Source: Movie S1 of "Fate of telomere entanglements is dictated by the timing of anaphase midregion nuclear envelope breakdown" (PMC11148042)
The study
The authors film live mitosis in cells lacking Taz1, a telomere-binding protein. Without Taz1, replication forks stall at telomeres, and telomeres can become entangled and stretch between the separating chromosomes at anaphase. The authors ask how the state of the nuclear envelope (NE) relates to the fate of these entanglements.

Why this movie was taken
It is example 1 of four of a mitotically dividing taz1Δ cell kept at 32 °C. Green is GFP-Bqt4, an inner nuclear envelope protein used to follow the NE, including the part joining the dividing nuclei (midregion). Red is Rad11-mCherry, a subunit of RPA, which binds single-stranded DNA; RPA signal stretched between the separating chromatin masses is used as a marker of entanglements. Single merged two-colour panel; the label gives 2 min intervals. There are 8 frames and no running clock. By the paper's general methods, images are deconvolved maximum projections of 16 focal planes 0.4 µm apart. No scale bar is visible in the frames supplied.

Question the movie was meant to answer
What happens to the RPA signal between the dividing nuclei, and how is it related in time to the state of the NE there?

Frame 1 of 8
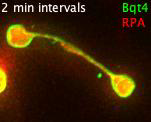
The cell is in late anaphase B, with its two daughter nuclei far apart but still joined by one tube of nuclear envelope. Fission yeast divides its nucleus by closed mitosis: the envelope stays around the chromosomes while a spindle inside elongates and pulls the nucleus into a dumbbell. In other work, the envelope of the midregion then opens locally, as its nuclear pores are dismantled, which exposes the spindle to cytoplasm so it can come apart (PMC11228871).

Bqt4 outlines both rounded daughters and runs along the whole bridge with no clear gap, so the midregion looks continuous at this resolution. The bridge bows gently, probably because it follows a long, bending spindle, which is not labelled here.

RPA fills both daughter nuclei, as expected for an abundant nuclear protein, and is also concentrated in the middle part of the bridge, slightly nearer the daughter beside the neighbouring cell. The Bqt4 tube is swollen along the same stretch, about one and a half times as wide as elsewhere. The extra RPA could therefore be soluble protein in a roomier lumen, single-stranded DNA in telomeres that stalled in replication without Taz1 and stayed entangled, or both. The test is which part of this RPA persists once the midregion envelope changes.

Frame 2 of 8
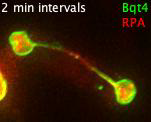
The envelope around the middle of the bridge has changed within one 2 min interval: Bqt4 is now largely missing there, apart from small remnants, while it still marks a sleeve running out from each daughter nucleus. This probably reflects the local midregion breakdown expected at this stage, although loss of one inner-membrane protein does not by itself prove that the membrane has opened.

RPA remains in that gap, as a faint thread with a brighter spot near its centre. The spot also carries Bqt4, so it may be a scrap of old bridge envelope still wrapped around DNA. An open tube should quickly lose freely diffusing RPA, so the bare parts of the thread strengthen the case for RPA bound to single-stranded DNA in an unresolved entanglement. The thread is thinner and weaker than the earlier stretch, probably because soluble RPA has escaped the swollen midregion, though the DNA could also have begun to be processed.

The two sleeves differ. The one on the daughter beside the neighbouring cell has lost about half its RPA and much of its Bqt4, whereas the other is still well filled with both, perhaps still in open communication with its nucleus.

The daughters are no farther apart, so further spindle elongation is unlikely to explain the thinning. Each keeps its Bqt4 rim and most of its RPA, consistent with the change being confined to the bridge.

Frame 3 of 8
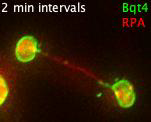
The sleeves are withdrawing while the RPA thread between the nuclei survives, and one daughter has begun to lose RPA. The Bqt4 sleeves have shrunk to stubs, the longer one on the daughter farther from the neighbouring cell, probably as bridge membrane is drawn back into the nuclei.

The diffuse RPA of that farther daughter has dropped from about equal to its sister's to roughly three-quarters of it in 2 min. Because the sister hardly changed, bleaching does not explain this. Soluble RPA is probably leaking through the end of its stub, which points to an incomplete seal on this side, although Bqt4 still outlines the nucleus.

RPA runs as a faint, nearly continuous thread through most of the space between the stubs, so the Bqt4-free stretch is almost twice as long as before. Persistence for a second frame fits RPA held on single-stranded DNA better than soluble protein, unless membrane lacking Bqt4 still encloses it. The earlier central spot has dimmed, and a weak spot with a trace of Bqt4 now lies nearer the daughter beside the neighbouring cell, though whether it is the same one is unclear.

The daughters have moved about 6% closer together, consistent with spindle disassembly, so the spindle is probably no longer stretching the thread. The entanglement therefore appears to outlast Bqt4 loss in the midregion.

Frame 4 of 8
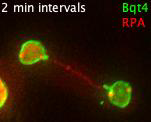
The daughter nuclei stay linked by RPA-marked DNA, while the daughter farther from the neighbouring cell goes on losing its RPA. In this 2 min its diffuse RPA has fallen by more than half, to about 40% of its sister's, leaving two bright foci at its rim, one near the base of its stub. Its sister has dimmed only modestly, so bleaching is an unlikely cause. Soluble RPA has probably leaked out, perhaps through an opening kept at the stub by the DNA passing through it, while RPA on single-stranded DNA stayed as foci. Recruitment into those foci could contribute, and no separate leakage reporter is present.

The sister also shows two rim foci above its diffuse RPA, one at the base of its own stub, so RPA-marked DNA may be anchored where the thread enters each nucleus.

The nuclei have moved about a tenth closer, and the thread has shortened with them. It is still fairly straight, keeps its spot, and is nearly as bright per unit length as before. It may be recoiling elastically, though whether it pulls the nuclei or merely follows them is unclear. Bqt4 still caps both stubs and is missing along the thread except for a trace at the spot.

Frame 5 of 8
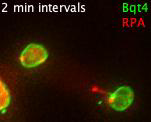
The entanglement has come apart on one side: the RPA thread has let go, probably at or near the daughter closer to the neighbouring cell, and has drawn back toward the other. That other daughter now carries a bright RPA bulb on a short stalk outside its Bqt4 rim, with no thread across the remaining gap. Bulb and stalk together hold roughly as much RPA as the whole thread did, packed into less than half its length, so recoil of the same RPA-coated DNA is enough to explain the brightness without new loading. This also implies that little of the thread went the other way. An unlabelled DNA strand could still span the gap, and whether a nuclease, topoisomerase or tension released the thread is unknown.

The separation comes 4–6 min after Bqt4 loss in the midregion was first seen, with the nuclei about equally far apart.

The freed daughter has absorbed its stub and keeps its diffuse RPA, consistent with a sealed envelope. An RPA focus remains on its rim on the side facing the bridge and could be its end of the former entanglement. Its sister remains depleted, with Bqt4 and RPA concentrated near the stalk's base, where trapped DNA probably still hinders sealing.

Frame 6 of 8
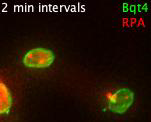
The released DNA is being reeled in by the daughter that kept it. In 2 min the RPA bulb has moved about two-thirds of a nuclear diameter and lost its visible stalk, so it now sits against the nuclear surface, partly overlapping a bright Bqt4 patch. Elastic recoil and chromatin compaction could both pull it in. Part of the RPA still lies outside the Bqt4 rim, so the DNA has probably not fully re-entered, and the Bqt4 patch may be envelope gathered around the site where it passes through.

This nucleus has not regained diffuse RPA, apart from a weak focus inside. A sealed nucleus should re-import RPA, so either the opening persists or import has had too little time.

The freed daughter retains diffuse RPA plus two foci, perhaps its own damaged telomeres. It has become more oval and moved slightly toward its sister. With no RPA thread between them, that movement need not reflect DNA tension.

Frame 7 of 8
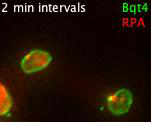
The daughter that kept the entangled DNA now appears to be bringing it back inside and closing envelope over it. Two minutes ago RPA projected beyond the Bqt4 patch. That order has now reversed, with the brightest Bqt4 forming a cap on the outside and the RPA focus lying just inward, at or within the rim. This fits the released DNA recoiling through the remaining opening while inner-membrane protein gathers over the site, although in a projection the DNA could still lie against the outer surface.

The interior of this nucleus shows a broader central focus and slightly more diffuse RPA. Import may be restarting as the seal improves, but the gain is small and the nucleus remains dimmer in RPA than its sister.

The freed daughter keeps its diffuse RPA and a focus at the rim, so its envelope still appears sealed. Its RPA-poor lobe may be the nucleolus, which is unlabelled. No RPA thread reappears between the two, so the separation has held.

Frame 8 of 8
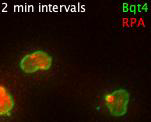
The retrieved DNA has stalled at the nuclear surface, in a small pocket bounded on its outer side by Bqt4. The RPA focus is rounder and more compact, with the Bqt4 cap curving around it, but it has moved with the nucleus rather than deeper inside. Its total RPA has barely changed, so the remnant is being held rather than visibly dismantled. Envelope has probably gathered over the DNA, though a projection cannot show whether the pocket is closed.

The slight gain in diffuse RPA has held while the inner focus has faded: this nucleus now has nearly half its sister's diffuse RPA, against about a third 4 min ago. Slow re-import through a better seal fits, but most of the rise is relative to a fading sister, and nuclear shrinkage or RPA released from the focus could contribute. Its outline has also become less round, perhaps because it lost volume through the leak.

The freed daughter keeps its RPA but is now indented into two lobes, the RPA-poor one possibly nucleolar; external microtubule forces or spare membrane could cause this.

Overall, the entanglement outlasted midregion Bqt4 loss, separated 4–8 min after it, and left most of its visible RPA-marked remnant with one daughter. This order fits resolution after envelope opening, but does not prove that opening caused it.

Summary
Fission yeast divides its nucleus inside its envelope, then locally remodels the bridge between the daughters. Without Taz1, stalled telomeres can stay entangled across that bridge. At 0 min, Bqt4 lined the whole bridge and RPA was concentrated in its swollen middle, as soluble protein, single-stranded telomeric DNA, or both. By 2 min, Bqt4 was largely gone from the midregion while a thinner RPA thread persisted. At 4 min, Bqt4 was reduced to stubs, the thread spanned the gap, and the daughter farther from the neighbouring cell had begun to lose diffuse RPA. By 6 min that daughter held only about 40% of its sister's, probably because of an opening held by trapped DNA. By 8 min, the thread had detached, probably at or near the other daughter, and recoiled into a bulb outside the depleted nucleus. At 10 min, the bulb reached that nucleus's surface. At 12–14 min, Bqt4 capped the RPA focus, and diffuse RPA rose only slightly, to nearly half the sister's. The freed daughter kept most of its diffuse RPA, declining slowly.

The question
RPA between the nuclei outlasted Bqt4 in the midregion, then separated on one side and was retrieved by one daughter. Bqt4 was lost between 0 and 2 min (frames 1–2), the thread persisted through 6 min (frames 2–4), and it separated between 6 and 8 min (frames 4–5). The delay was therefore 4–8 min. The movie answers the order of events clearly for this cell, but the relationship only partly: one cell cannot show that envelope opening causes resolution, Bqt4 loss does not prove opening, and unlabelled DNA could have persisted. Related genetic work does link faster midregion envelope breakdown to better resolution (PMC11228871).

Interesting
1. Only the daughter that kept the remnant lost most of its diffuse RPA, and the loss began 2 min after Bqt4 loss was first seen, before the thread separated (frames 3–8). Trapped DNA may hold its envelope open. A thread alone may not be enough, because in example 2 of the study both daughters keep most of their RPA while one persists. I am moderately sure of leakage; export or altered import is possible. An NLS-tagged fluorescent protein and photobleaching would test it, with ESCRT-III imaging to follow repair.

2. Bqt4 concentrated where the remnant met the nucleus, and finally lay outside the RPA (frames 4–8). Envelope may gather to enclose returning DNA, or may trap it in a pocket. In other work, Bqt4 binds phosphatidic acid, and losing it together with Lem2 ruptures the nuclear membrane (PMC11253665), so a repair role is plausible. The rearrangement is clear, its meaning uncertain. Super-resolution or correlative electron microscopy, with Lem2 and a DNA label, could distinguish these.

3. The freed daughter carried RPA foci from before separation, one of them facing the bridge, and became oval, then two-lobed, afterwards (frames 4–8). The foci could be damaged telomeres or its end of the entanglement, and the shape could reflect spare membrane, microtubule forces or a nucleolar lobe. I am unsure. Telomere, nucleolar and tubulin markers would test this, compared with taz1+ cells and taz1Δ cells without entanglements.

